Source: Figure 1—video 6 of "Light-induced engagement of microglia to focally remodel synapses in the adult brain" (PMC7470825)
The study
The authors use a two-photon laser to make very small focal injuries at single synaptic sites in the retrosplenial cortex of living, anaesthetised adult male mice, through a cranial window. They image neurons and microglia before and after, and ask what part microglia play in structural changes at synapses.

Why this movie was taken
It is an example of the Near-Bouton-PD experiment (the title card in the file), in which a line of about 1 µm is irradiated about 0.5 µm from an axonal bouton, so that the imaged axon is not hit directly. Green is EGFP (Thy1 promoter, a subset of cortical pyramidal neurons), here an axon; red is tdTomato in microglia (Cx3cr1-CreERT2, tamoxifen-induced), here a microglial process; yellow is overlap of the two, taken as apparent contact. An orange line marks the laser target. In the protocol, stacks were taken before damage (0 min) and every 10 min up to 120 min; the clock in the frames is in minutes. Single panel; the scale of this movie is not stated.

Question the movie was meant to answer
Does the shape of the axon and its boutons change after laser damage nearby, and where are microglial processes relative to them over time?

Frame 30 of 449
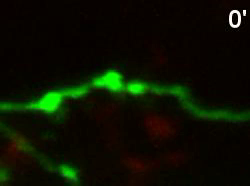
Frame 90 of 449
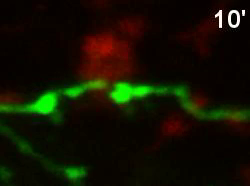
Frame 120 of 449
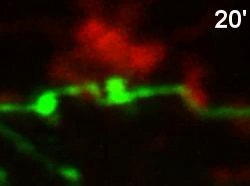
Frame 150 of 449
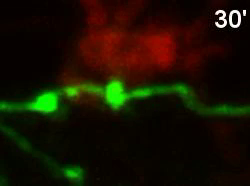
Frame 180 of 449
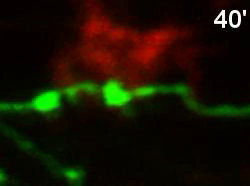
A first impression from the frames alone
An en passant bouton becomes a side-projecting column, extending, partly shortening and extending again toward the injury. Seen: the compact baseline bouton lies in line with the shaft. It is elongated across the axon by 20-30 min, a column at 70 min, shorter at 80, leaning at 90-100, upright and two-lobed at 110, and its longest column at 120 min. The axon then passes along its base and the tip is level with the laser target. Known: most cortical boutons are fairly stable in shape over hours. Inference: an in-line swelling may turn into a terminaux-like side projection, through cytoskeletal growth, traction or a changed tissue space. Tilt could exaggerate the length, but the base stays put while the head moves, and the outer bouton does not stretch with it.

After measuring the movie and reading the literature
Bouton near laser injury grows a side column
After a tiny laser injury beside one axon, one of its synaptic swellings became a side column reaching the injury site over two hours, an event the authors already show and call a filopodium.

What cannot be tested comes first. There is no z-stack, no undamaged axon movie, no presynaptic label and nothing after 120 minutes, so growth in three dimensions, its cause, and conversion into a terminaux-type bouton stay open.

What is seen, in one bouton on one axon, is clear. Its extent across the axon rises from 18 pixels (about 1.5 µm) to 38 (about 3.1 µm), with a tip level with the laser line at 120 minutes. The outer bouton on the same axon stays at 18.2 ± 1.8 pixels, and four brightness cut-offs agree. The shortening between 70 and 80 minutes is only 6 pixels, about 2.3 standard deviations of a difference, so it is weaker than the first reader implied. The lean at 90-100 minutes is not shared row shear.

Several results count against simple growth toward injury. By 10 minutes the bouton had moved 12 pixels away from the laser, its bend flattened, and the flanks moved apart by several pixels. At 70 and 110 minutes the head only regains its starting row; it passes it by about 0.7 µm at 120 minutes alone. A neighbouring bouton may have merged in, and saturation prevents a volume measurement.

Some new side projection appears in 3 of 3 near-bouton movies, on the targeted bouton in 2 of 3. The full sequence appears in 1 of 3, and the early shift away from the laser in 1 of 3; in the other two the bouton moved slightly toward the line. In the microglia-depleted movie the projection lies on the far side, so neither direction nor a strict need for microglia holds in every case, though the authors find fewer such events after depletion. In the main movie red in the column zone peaks with the first extension, at 60-70 minutes, but is falling when the column is longest.

I judge injury-evoked side outgrowth plus local displacement most likely, about 0.7. Passive deformation and tilt are the main rivals.

The finding is already in the source paper. Figure 1—figure supplement 2C prints this sequence as filopodia from targeted and adjacent boutons; occurrence is 79.55%, and length and stability are plotted. At 120 minutes the column is about half as wide as its base, in line with the authors' definition. Related presynaptic filopodia that deform boutons are reported in culture and slices. Only the early shift and one uncertain shortening are left over, so the score is low.

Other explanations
1. Passive deformation (about 0.15): the shaft is displaced while the head stays attached or springs back. For: 12 px early shift, bend flattening, flank separation, head regains its old row. Against: tip passes its original row at 120 min; wide-box green +28% (saturation-limited).
2. Tilt or projection change (about 0.1): 5-10 slices at 1 µm, 2D display. Against: outer bouton steady, many-step change. Needs z-stacks.
3. Scan motion (about 0.03 for net length; probable for stepped edges). The 90-100 min lean is not common row shear: bud and column slant oppositely.
4. Axotomy with end bulb (about 0.02): junction minima 62-130 versus flank shaft 62-126, but in several frames the junction is dimmer than flank (e.g. 62 vs 84 at 70 min). Authors excluded evident axotomies.
5. Microglial traction (not separable, a mechanism within the above): red above the site is 138 at 20 min and 58 at 120 min, when the column is longest; red in the column zone peaks at 60-70 min (85-87), when the first extension occurs. The second fact favours a link, the first does not; a projection also formed without microglia.

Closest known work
Nearest: PMC7470825 (source, opened): the same event, named and measured as a bouton filopodium. Left over: one early displacement and one shortening step in one bouton.
PMC5964317 (opened, passages): microglial contact with spine-head filopodia and occasional stretching of the whole spine in slice culture; postsynaptic, no laser injury.
PMC13715708 (opened, passages; later than the source): activity-evoked presynaptic filopodia deform boutons, extend and retract; culture and slices, no injury.
PMC12969063 (opened, passages): laser axotomy in Thy1-GFP-M cortex with en passant and terminaux boutons at 48 h intervals; no within-hours conversion in the passages read.
PMC7304593 (opened; search words not found).
PMC5675596, PMC5792425 (search openings only, not opened): in vivo bouton size measurement and fluctuation.

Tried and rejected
Drift: flanks move at most 3 px vertically relative to 0 min, but up to 6 px horizontally. Threshold dependence: four cut-offs agree. Repeated frames: none across time points. Common shear: rejected for the lean. Volume gain from green sums: abandoned, saturation. My earlier claim that the column is too thick for a filopodium: withdrawn after measuring width against its base. General shift away from the laser: rejected, since at 10 min the targeted bouton's centroid moved 8 px toward the line in video 3 and 4 px toward it in the depleted movie. Flank registration in those two movies is weaker (as low as 0.58 for the right flank), so their local shifts are uncertain. General growth toward the injury: not supported.

